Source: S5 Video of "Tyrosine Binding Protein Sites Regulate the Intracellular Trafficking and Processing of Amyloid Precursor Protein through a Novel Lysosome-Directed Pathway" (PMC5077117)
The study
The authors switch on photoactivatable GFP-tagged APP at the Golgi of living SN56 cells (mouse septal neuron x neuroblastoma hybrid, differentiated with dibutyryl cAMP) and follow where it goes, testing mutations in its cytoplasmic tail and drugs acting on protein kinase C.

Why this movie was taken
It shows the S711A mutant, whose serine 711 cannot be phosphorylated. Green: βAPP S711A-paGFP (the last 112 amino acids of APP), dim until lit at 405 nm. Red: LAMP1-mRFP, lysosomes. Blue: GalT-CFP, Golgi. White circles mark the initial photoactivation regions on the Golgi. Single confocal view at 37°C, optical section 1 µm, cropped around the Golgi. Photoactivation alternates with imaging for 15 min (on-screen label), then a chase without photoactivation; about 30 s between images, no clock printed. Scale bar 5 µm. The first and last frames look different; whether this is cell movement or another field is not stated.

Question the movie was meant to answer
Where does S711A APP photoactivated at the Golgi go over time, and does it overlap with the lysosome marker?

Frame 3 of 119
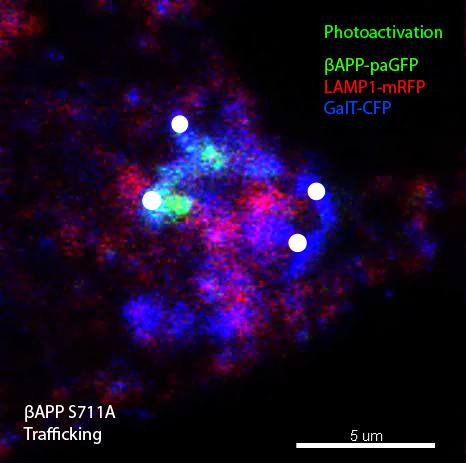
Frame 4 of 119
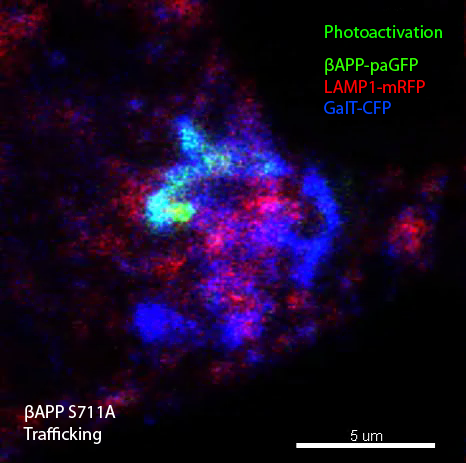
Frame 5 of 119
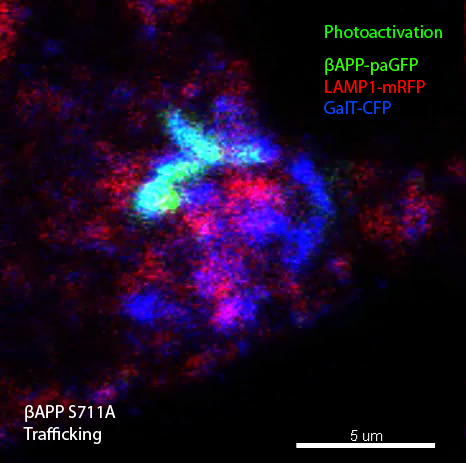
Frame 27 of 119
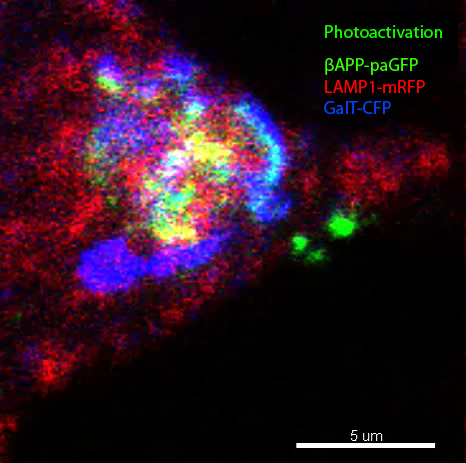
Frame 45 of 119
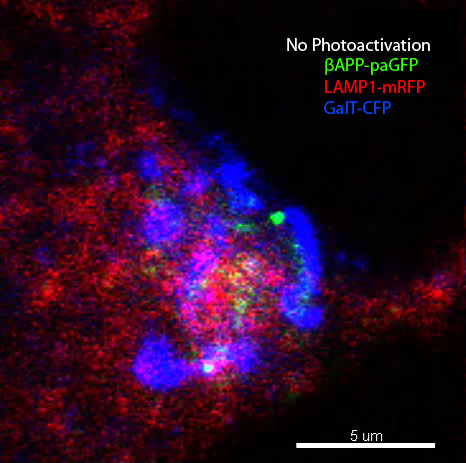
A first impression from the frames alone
APP leaves the left arc as an abrupt bulk shift, not a trickle, while activation is still running. For about 10 min the arc holds a bright, nearly continuous APP pool. Between frames 21 and 24 (about 1.5 min) the arc becomes patchy and the centre fills, and by frame 27 paGFP follows LAMP1 more than GalT. Steady vesicle export would normally drain the arc and fill the target gradually. A near-synchronous change could mean tubular export, a transient Golgi-endolysosome connection or a cargo-load threshold. A stage or focus step that moved the activation sites onto the centre could look the same.

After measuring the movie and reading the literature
Drifting cell probably slid under fixed laser spots
In the one cell filmed, the sudden jump of glowing APP from the Golgi arc to the lysosome-rich centre coincides with the cell drifting under laser spots that seem to have stayed put, so direct lighting of the centre probably explains much of it and no burst of transport is needed.

What cannot be tested comes first: the movie does not give the laser coordinates, there is no z-stack or single-pulse repeat, and this is one event in one S711A cell. The cause is therefore inferred.

The first reader saw something real. After aligning on the Golgi marker, APP in the left arc falls from 206 to 132 between frames 21 and 24, and to 70 by frame 27; the LAMP1-rich centre climbs from 30 to 102, then 139. APP stops following GalT (correlation 0.63 to 0.06) and begins to follow LAMP1 (-0.32 to 0.43).

Did APP travel, or did the laser light a different place? The targets are small, and the cell drifts about 4 um between frames 7 and 22. With the circles held still, the lower-left target leaves the arc by frame 16 and is in the centre from frame 23; the upper one leaves the arc a frame before the arc dims. New green recurs at nearly the same image position beside the lower-left circle while the cell moves beneath it.

Against random four-point patterns, using an offset from frame 2 alone, new signal in frames 18-27 lies near the fixed sites more than chance (49.6 versus 18.8, p=0.003). It is positive in frames 4-12 (p=0.002) and null once activation stops (p=0.79). Cell-following sites are at chance in frames 18-27.

Several results go the other way. Without an offset, p=0.14; frames 13-17 are null. Only the left pair is significant alone; the right pair is not (p=0.38). The arc barely dipped when targets were off it at frames 7-8, though it was clipped. Fig 5a, apparently the same cell, marks a different target set. I therefore put target drift at about 70%.

Clipping of half the arc, about 15% GalT fading there and a 1.8-fold LAMP1 gain jump at frame 25 also sharpen the impression.

None of five other movies shows the joint change, but the comparison was coarse: S6 has an equal fall in GalT correlation near frame 10, and S1 a rise in LAMP1 correlation without the GalT fall.

The paper gives only end-point colocalisation and says targets were monitored. The nearest paper opened, PMC4237969, established rapid Golgi-to-LAMP1 transport with a nocodazole control; nothing here overturns that. A real burst remains possible (about 8%) but unneeded. What is left is a caution about drift in one example cell, not new biology.

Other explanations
(a) Refocus or Golgi rearrangement bringing a pre-existing central pool into the 1 um section, about 14% as main cause. For: arc GalT fades about 15% and the arc breaks up. Against: centre GalT stays flat (118 to 122) while paGFP there rises over fourfold. No z-stack, so not excluded.
(b) Real abrupt export (tubes, transient Golgi-endolysosome connection, load threshold), about 8%. For: arc falls as centre rises; their summed display signal is roughly constant (1193 to 1040-1171); the arc drains faster than loss of replenishment readily explains. Against: clipping makes the sum unreliable; timing coincides with target drift; new signal is tied to image-fixed positions; no joint change in 0 of 5 other movies. None of the three routes was tested.
(c) Gradual traffic made to look abrupt by clipping, about 8%. Some gradual rise is seen (centre 8 to 23 over frames 7-19), but direct lighting could also cause it.
(d) LAMP1 gain change: explains extra yellow from frame 25, not the paGFP relocation before it.

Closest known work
Nearest opened: PMC4237969 (passages), same lab, construct type and assay; APP goes from Golgi to LAMP1 compartments within seconds, nocodazole/cytochalasin holds activated APP in the Golgi, and targets are monitored against drift. Same: Golgi-to-LAMP1 relocation during activation. Different: no synchronous switch in the passages read; drift is named but treated as controlled. Left as new: only that in this example movie, drift relative to the drawn targets coincides with the LAMP1 overlap, a caution rather than biology. PMC5077117 (source, passages opened). PMC9352552 (passages opened): AP-1-dependent Golgi export of APP over hours, whole-cell synchronised release. PMC9861033 (abstract opening only): cargo exit from the Golgi fits exponential decay, with piecewise fits (first segment flat) in some conditions; not APP. PMC9303681 (abstract only): APP and BACE1 segregation in the Golgi. One search for target-drift artefacts with photoactivatable GFP found no relevant paper.

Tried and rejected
Phase-correlation registration was checked with masked GalT correlation; both gave similar GalT drift. The first constellation test was equivocal at zero shift (0.80 versus median 0.75, frames 17-20; its largest peak lay at (16,32) px) and also found peaks for cell-following sites. The offset in a check had been chosen after seeing late frames, so I repeated with an offset from frame 2 only plus a post-activation control. Conservation of arc plus centre signal was dropped as evidence because of clipping. The vesicles at the right edge fit the fixed right-hand sites by eye, but that pair is not significant alone, so I do not claim they were lit directly. Drift in the other movies was measured only in 3 px steps, so slow drift would be missed; S6 moved (18,45) px without a comparable transfer by eye.

